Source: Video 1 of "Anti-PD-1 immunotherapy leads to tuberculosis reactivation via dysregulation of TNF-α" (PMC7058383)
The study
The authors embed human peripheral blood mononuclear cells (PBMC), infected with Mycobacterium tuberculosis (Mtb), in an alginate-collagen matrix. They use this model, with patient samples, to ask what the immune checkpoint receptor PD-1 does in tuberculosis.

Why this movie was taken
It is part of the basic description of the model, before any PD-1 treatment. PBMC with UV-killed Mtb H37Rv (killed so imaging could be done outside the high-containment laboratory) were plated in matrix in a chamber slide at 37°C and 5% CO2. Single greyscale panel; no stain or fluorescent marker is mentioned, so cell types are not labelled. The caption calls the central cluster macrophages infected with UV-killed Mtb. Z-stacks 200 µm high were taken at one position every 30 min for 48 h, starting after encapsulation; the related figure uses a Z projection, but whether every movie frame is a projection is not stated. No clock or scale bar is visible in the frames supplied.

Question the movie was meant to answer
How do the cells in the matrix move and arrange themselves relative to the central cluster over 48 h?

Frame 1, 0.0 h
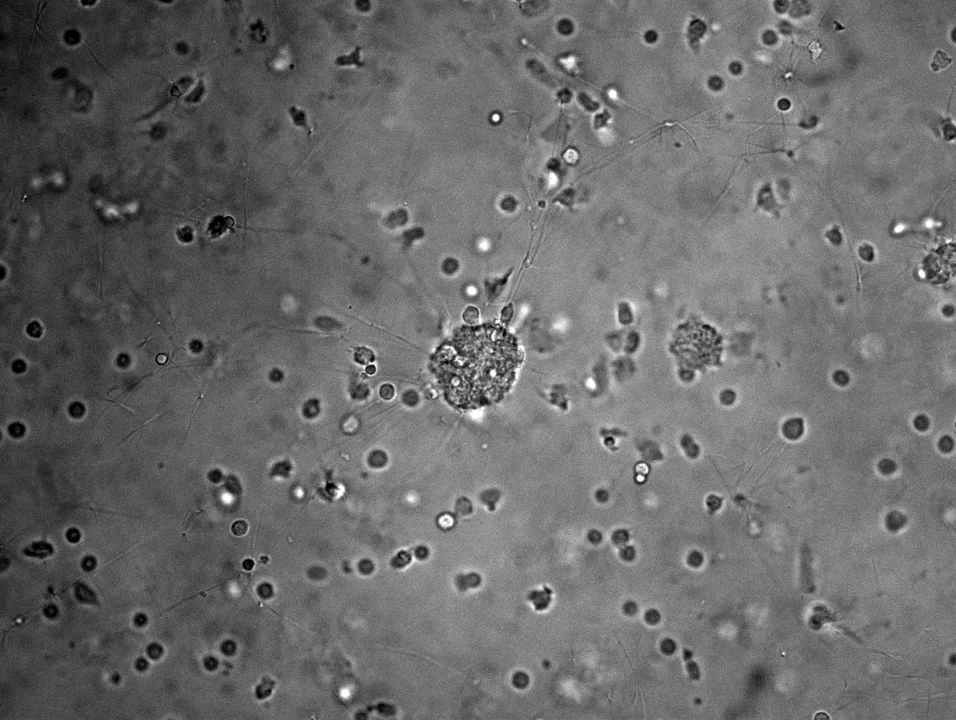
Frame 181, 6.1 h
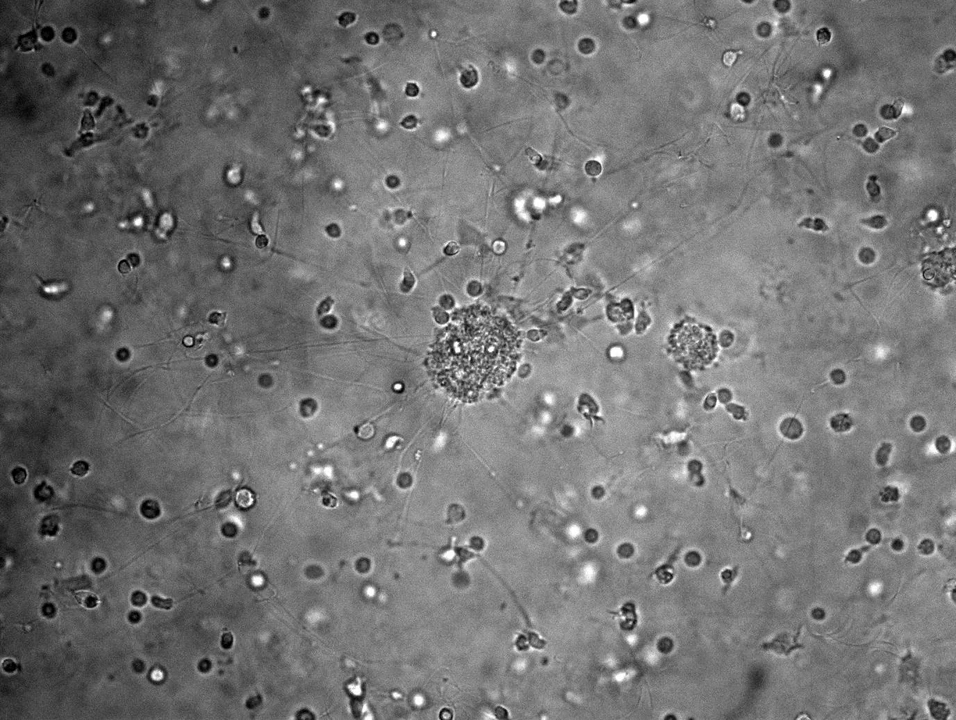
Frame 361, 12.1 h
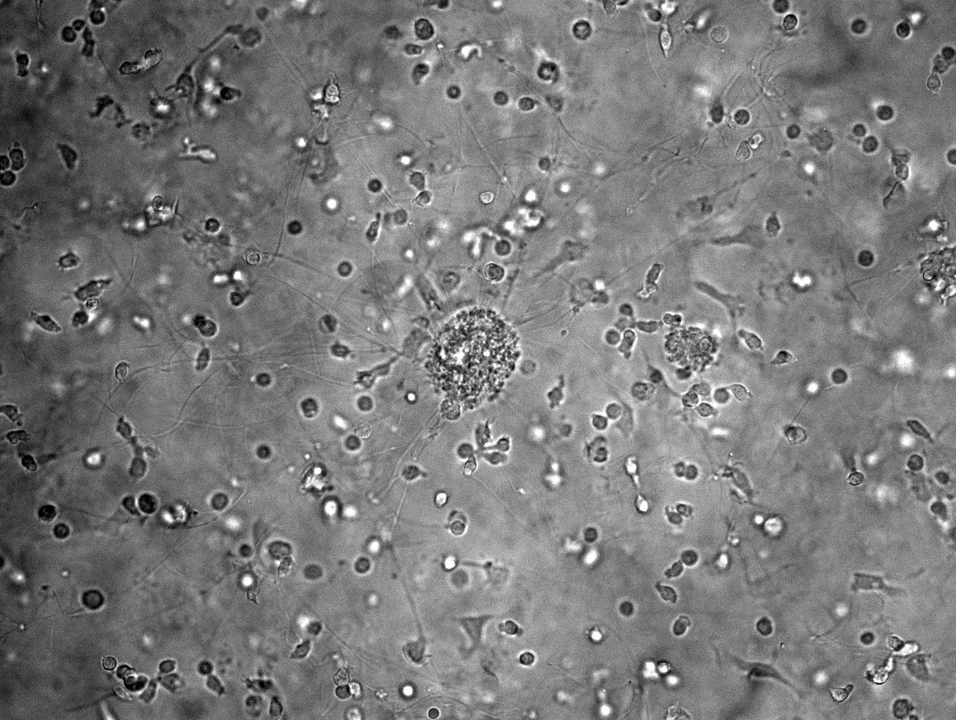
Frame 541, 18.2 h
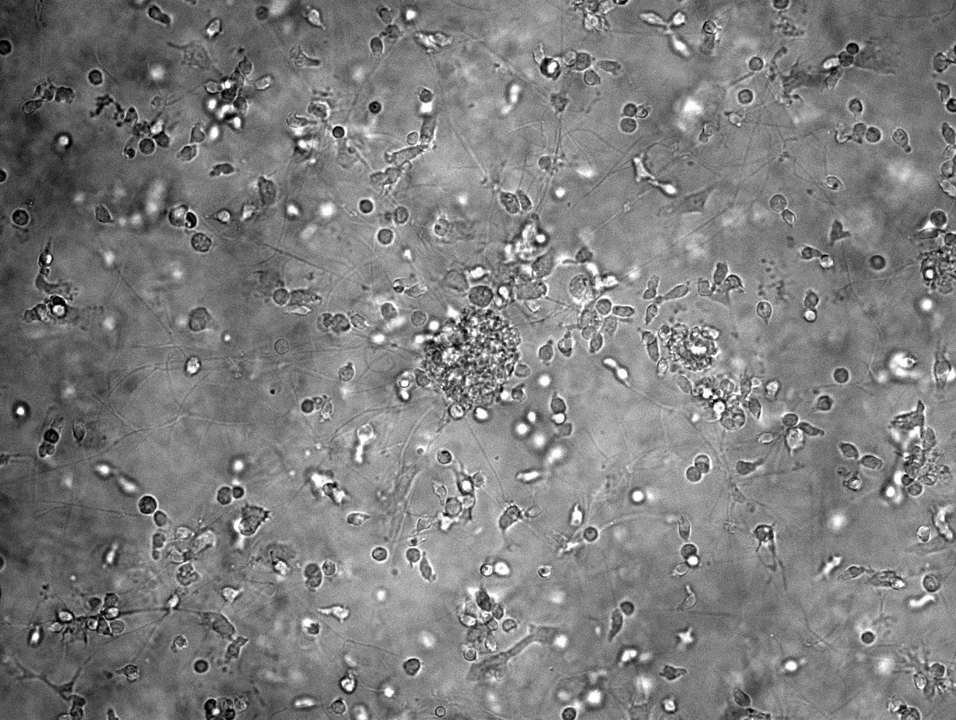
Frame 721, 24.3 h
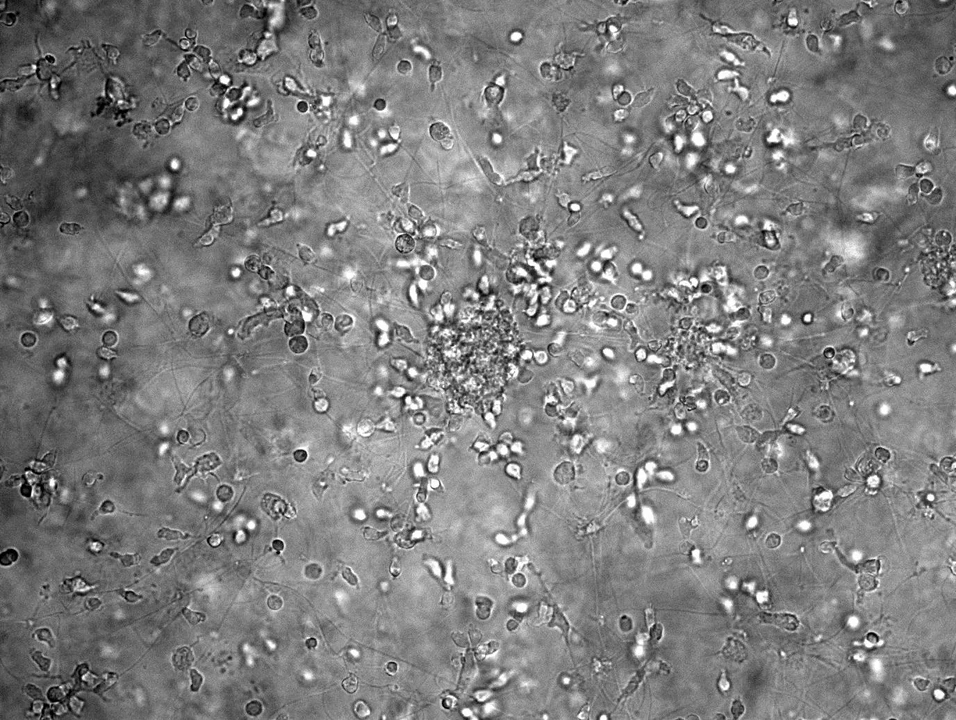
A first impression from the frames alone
The starting aggregates are made of granules far smaller than the surrounding leukocytes. Seen: both aggregates begin as compact, smooth-outlined discs packed with grains several times smaller than the neighbouring round cells, and no cell boundaries can be resolved inside. The caption calls the central one infected macrophages. The smaller one stays compact until about 19 h and then loosens as cells crowd in. From other work, PBMC preparations can contain platelets, and mycobacteria clump readily. Inference: the cores could be macrophages with coarse granularity, platelet-rich aggregates, bacterial clumps or debris. The answer changes the meaning of recruitment: cells may be attacking a particulate core rather than joining a macrophage cluster.

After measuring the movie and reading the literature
What the starting tuberculosis cluster contains is unproven
In one unstained movie of a lab model of tuberculosis, two compact lumps that immune cells later gather on look fine-grained from the first frame, but the measurements do not separate them from tightly packed cells, so what they are made of remains unknown.

The tests that would settle this, stains for nuclei, macrophages, platelets and bacteria and the uninfected control, cannot be run on one unstained movie. The pixel tests that could have pointed to non-cell material came out against it or undecided.

What is seen: two of three aggregates look fine-grained in the first frame, without clear cell outlines. The central one is about 53 µm wide and the smaller about 31 µm; round cells are about 7 µm, n=54. Grain density is somewhat higher than in cell masses.

What fails: against 186 contrast-matched windows, the core's fine texture exceeds the 95th percentile at 27 of 48 times, but the highest control at only 1 of 48. The small aggregate exceeds the 95th percentile at 5 of 48. Grain spacing is nearly what cells give with the same filter. The core's pattern is still, but 167 single round cells are stiller (median 0.91, against 0.68-0.85), so stillness does not mean inert. The small aggregate shows rounded lobes from about 10-12 h and splits near 20 h. The third aggregate, cut by the frame edge, is lumpy.

One addition: fine fibres radiate from the central core, above every one of 120 controls at 16 of 18 times. The small aggregate has none at 18 of 18; the third is not well testable. The gel contains collagen, so these need not be fibrin.

My leading reading is a pre-formed clump of packed macrophages with killed bacteria and perhaps platelets or debris (about 0.6). It fits overnight flask culture and pelleting and the lobes. A platelet- or fibrin-rich clump (about 0.2) stays open because Ficoll preparations often carry platelets, but it has no marker, no contraction and fibres at one of three. A pure bacterial ball is unlikely at the stated dose (assumed volume).

The paper describes the core in different words: infected macrophages (video), a focus of killed Mtb (Fig 2A), an 'infected core' (text). Fig 2A shows the aggregates without discussing them; the reporting form is silent. The nearest paper opened, PMC5238961, reports evenly spread cells at first and aggregates by day 7. What is left as new is only that granular aggregates of unverified content are present from the first frame.

Consequence (inference, one movie): cells gather here on existing bodies, not in a granuloma arising from dispersed cells. Whether the bodies' content causes recruitment is untested.

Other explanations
1) PLATELET- OR FIBRIN-RICH AGGREGATE, about 0.2. For: grains of a few micrometres; leukocyte-cone PBMC by Ficoll, which often keep residual platelets; calcium and human serum used; radial fibres from the first frame at the core. Against: spacing is largely set by the filter; fibres at only 1 of 3 aggregates, not at the small granular one; the gel contains collagen, so fibres may be strained collagen; no shrinkage over 16.5 h; no platelet marker.
2) MOSTLY A CLUMP OF KILLED Mtb, about 0.1. For: the Fig 2A legend says 'focus of ultraviolet killed Mtb'; Mtb aggregates readily (abstracts). Against: a 54-µm ball is about 8x10^4 µm3, tens of thousands of bacilli; the stated MOI of 0.1 and 5x10^6 cells/ml give only about 1-2x10^5 in an assumed few hundred µl, and the field holds three aggregates.
3) DEAD-CELL DEBRIS, about 0.1. For: granular. Against: compact outline for most of a day. Stillness no longer counts for it.
OPTICS can act with any of these: focus contributes to the grain, since matched in-focus windows overlap the core. It does not explain the whole appearance, because neighbouring cells in the same frames have plain outlines.

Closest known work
NEAREST: PMC5238961 (passages opened), same group and matrix with live Mtb: cells evenly spread at first, aggregates by day 7, CD68+ giant cells inside. Left as new here: granular aggregates already present in the first frame, of unverified content, and conflicting captions.
PMC5296599 (passages opened): same platform; early granulomas from day 4, none in uninfected spheres; core at 0 h not addressed.
PMC6133369 (passages opened): PBMC-collagen with H37Ra; aggregates first at day 3, stained for macrophages and T cells.
PMC5319838 (passages opened): macrophages take up Mtb aggregates and dead infected cells; live Mtb, single-cell scale.
PMC13229373 (passages opened): CD61+ platelet aggregates in infected lymph nodes; not this culture.
PMC9449319 (passages opened): Ficoll PBMC often contain residual platelets.
PMC5668372 and PMC5047892, PMC8674758: search openings only; platelet pulling on fibrin, mycobacterial clumps.

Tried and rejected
Autocorrelation width as grain size: a leukocyte cluster gives a similar value; dropped. Leukocyte-template search: failed its positive control; dropped. Fine/coarse texture against 60 loose windows: replaced by 186 contrast-matched windows, which overlap the core. 30-min stability as a sign of inert material: rejected, single cells are as still or stiller. Nearest-neighbour spacing: not discriminating. First core mask leaked; replaced by a bounded mask. Contraction: none found.

